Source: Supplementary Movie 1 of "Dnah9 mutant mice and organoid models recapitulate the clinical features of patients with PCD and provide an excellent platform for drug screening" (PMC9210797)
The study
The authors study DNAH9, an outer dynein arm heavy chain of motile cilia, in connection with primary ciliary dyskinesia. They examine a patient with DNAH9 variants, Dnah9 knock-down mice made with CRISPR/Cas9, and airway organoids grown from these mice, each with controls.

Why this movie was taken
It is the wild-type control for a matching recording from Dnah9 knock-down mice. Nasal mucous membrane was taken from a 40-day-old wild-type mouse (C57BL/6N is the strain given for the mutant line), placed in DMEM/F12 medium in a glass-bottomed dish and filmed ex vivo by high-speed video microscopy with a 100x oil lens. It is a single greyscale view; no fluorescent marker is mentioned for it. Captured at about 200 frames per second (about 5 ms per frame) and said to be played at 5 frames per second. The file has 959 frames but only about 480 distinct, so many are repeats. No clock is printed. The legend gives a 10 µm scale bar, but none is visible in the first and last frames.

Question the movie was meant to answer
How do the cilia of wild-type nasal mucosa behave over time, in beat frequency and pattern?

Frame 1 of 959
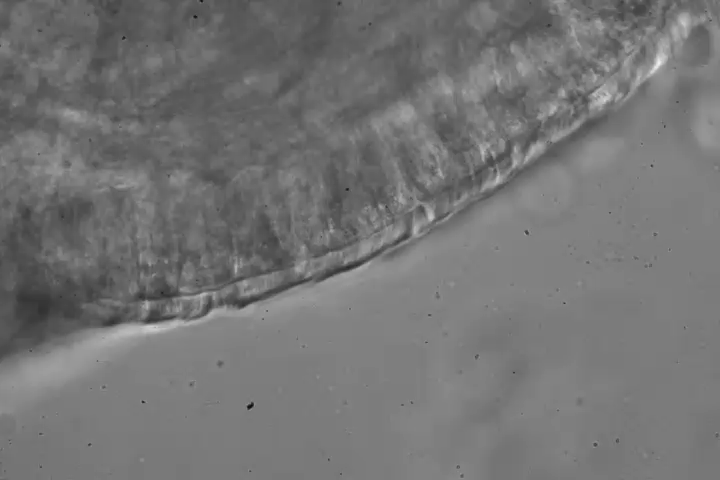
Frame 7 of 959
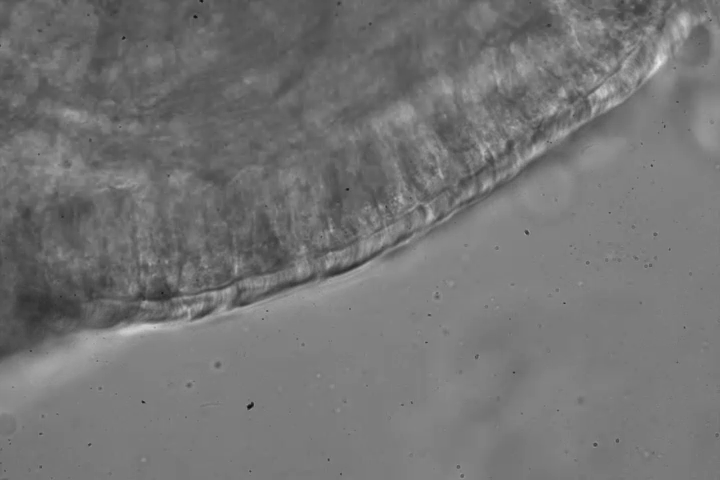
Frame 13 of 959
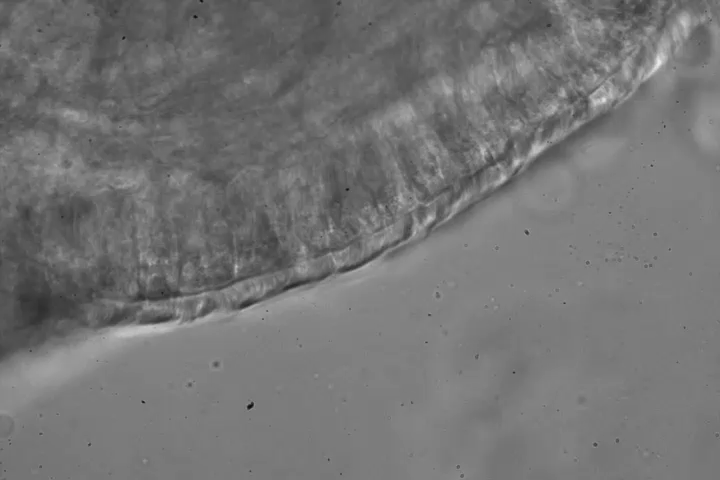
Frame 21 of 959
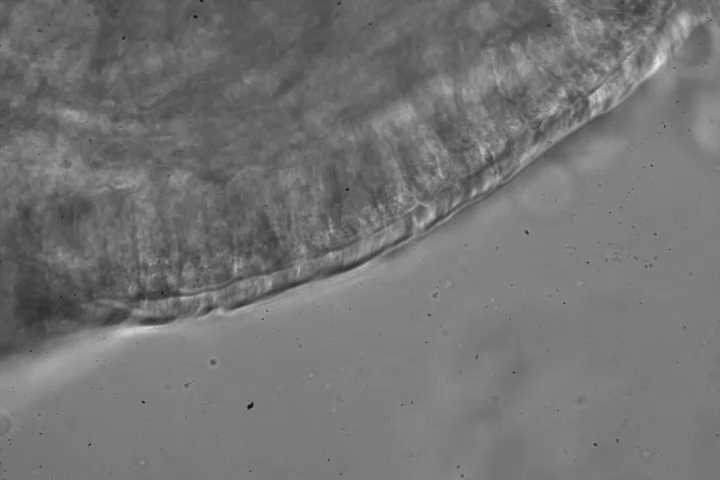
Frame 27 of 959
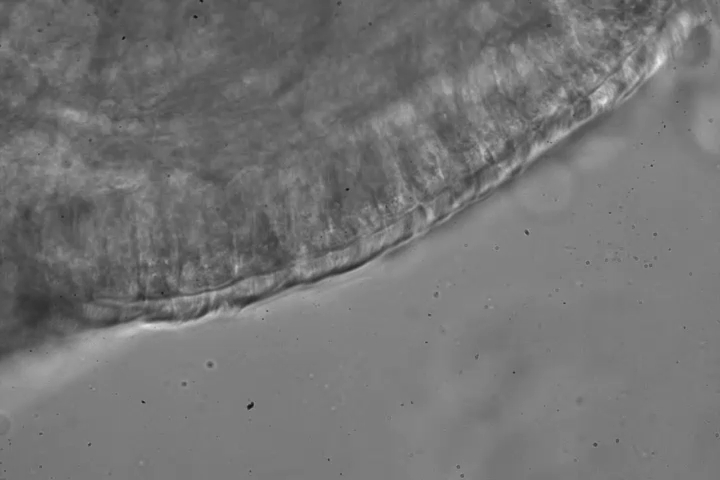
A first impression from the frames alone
Drifting particles pass through focus in the same order, so cilia-driven flow probably has a component out of the profile plane. Seen: several separate particles that drift toward the darker end appear to go from a dark, soft disc to a sharper dark dot to a bright-centred or ringed blur. One does this in frames 1-137 and one in frames 411-499. Two more show only the later, dark-to-bright part, in frames 521-603 and 819-876. Established: in transmitted light a small refractile particle often reverses contrast as it crosses focus. Inference: the particles move along the optical axis in a shared direction while they drift, so the effective stroke is oblique to this edge view or the flow spirals around the fold. The notes measure only drift within the plane. If this holds, flow speed is underestimated, and the angle between wave and flow is not a simple opposition. Sedimentation along the optical axis is the main rival; it should be slower than a focus crossing within a few beats, but it is not excluded. Identity between the sampled frames is my linking.

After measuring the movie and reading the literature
Drifting specks cross focus one way near cilia
In one movie of wild-type mouse nasal cilia, specks drifting close to the tissue nearly all pass through focus in the same order, and specks farther out tend to do the reverse, so the flow past the cilia is not confined to the filmed plane.

Not available here: a movie with cilia arrested, a depth calibration, a view from above, or a second wild-type nasal movie. The cause is therefore inferred.

Debris drifts past the beating cilia of this wild-type mouse nasal fold. The first reader saw specks go from dark blur to dark dot to bright blur and inferred travel along the optical axis. The observation is right. Raw frames show it, and tracking gives seven complete dark-to-bright crossings and one reverse. Two of the reader's details change: the opening frames hold three such particles, and the bright half of the frame 521-603 case was not confirmed.

I measured each particle's width and contrast sign over time. Within 90 px of the cilia edge, 31 of 33 tracks trend dark to bright. Between 90 and 150 px the split is even, and beyond 150 px 11 of 16 trend the other way. Distance perfectly separates the 31 significant tracks, though that cut was found after seeing the data (permutation 0 of 20,000). The effect survives correction for left-right position and appears in both halves of the movie. Synthetic particles were recovered 48 of 48; constant ones gave five false calls in 24 with no sign bias. Fixed debris and tissue stayed sharp.

So settling and focus drift do not explain the pattern: both predict one direction everywhere. In the Dnah9 knock-down movie, 37 free particles move at a median 6.8 px/s, and their 13 significant focus trends are mixed, 8 and 5. They do share a weak common drift, so a background current is possible, especially for the slow far particles.

The best reading is that flow near these cilia carries particles through the plane of view, and that it may turn over farther out as a roll. Evidence against the roll: five far tracks trend the other way without significance, all tracks beyond 150 px lie at the lower right, only one reverse crossing is complete, and particles of a different refractive class could mimic reversal. An oblique stroke cannot be told from tissue curving in depth. Underestimated speed is unproven, because blur cannot be converted to an angle.

The paper says the movies were taken to image cilia-generated flow, but Fig. 5 and the passages and legends read report beating only. The nearest study opened tracks beads in plane beside human nasal edges and keeps straight near-edge paths. Simulated swirls and return flow in another ciliated cavity are known. What remains new is the distance-sorted focus order in one movie, a caution for profile-view flow assays.

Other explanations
Sedimentation (<5% as main cause near tissue): predicts one direction everywhere; the signs differ with distance. My Stokes estimate (established physics, not measured) for micron-scale debris is a fraction of a micrometre per second, too slow. KD particles give mixed signs, 8 and 5.
Stage or focus drift (<2%): tissue and debris sharpness steady; near and far particles change oppositely over the same period.
Tumbling or flicker (<3%): would not give monotonic narrowing then broadening, e.g. track 115 dark 5.5 to 2.4 px, 1.2, then bright to 2.3.
Two refractive classes of particle (about 10%, far group only): a low-index particle moving the same way would show the reverse order; needs sorting by distance; not tested.
Background or compression artefact (<3%): visible in raw frames; synthetic controls show about 20% false calls but no sign bias.
Ambient dish current unrelated to cilia (about 10%): KD movie also has a weak common drift (6.8 px/s against about 106 near WT cilia), so a background current cannot be excluded for the slow far group.
Tissue curved in depth rather than oblique stroke: not separable here, about equally likely.

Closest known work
Nearest: PMC5510807 (opened). Human nasal ciliated edges in profile, microbeads, high-speed video, speed falling with distance. Same geometry and tracer idea; but tracking in plane, a 2D model, and only straight trajectories near an essentially vertical edge. Left as new: the focus-order sign of tracers and its reversal with distance, in mouse nasal mucosa, one movie.
PMC12779159 (opened): 3D simulations with transverse and vertical transport and swirls; theory, no tissue.
PMC6989091 (opened): zebrafish central canal, bidirectional cilia-driven flow in a closed cavity, with recirculation; reversal there is in the main flow direction.
PMC5678121 (opened): OCT particle tracking over Xenopus skin and mouse trachea; vector fields, no focus-order analysis seen.
PMC12566158 (opened): mouse trachea with microspheres; planar direction and speed.
PMC8827335, PMC7242329 (not opened, search openings only).

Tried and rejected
The reader's refutation test (crossings in both directions) is met in the letter: 7 forward, 1 reverse complete, and 8 reverse trends; but the directions sort by distance, so I do not take it as tumbling or settling.
Track 22 (slow out-of-focus blob) and tracks 52 and 91 (bad fits) were dropped; keeping them gives 25 forward and 10 reversed with near 24/2, far 1/8. Track 40 merged with 1. Tracks 97 and 24 seemed to flip in the linker but not in the strips. Track 119 flips in one final bin only, not counted.
Earlier statement that KD particles have no common direction was wrong.
No micrometres, depths or angles: no visible scale bar or through-focus calibration. 8 of 10 literature searches used.

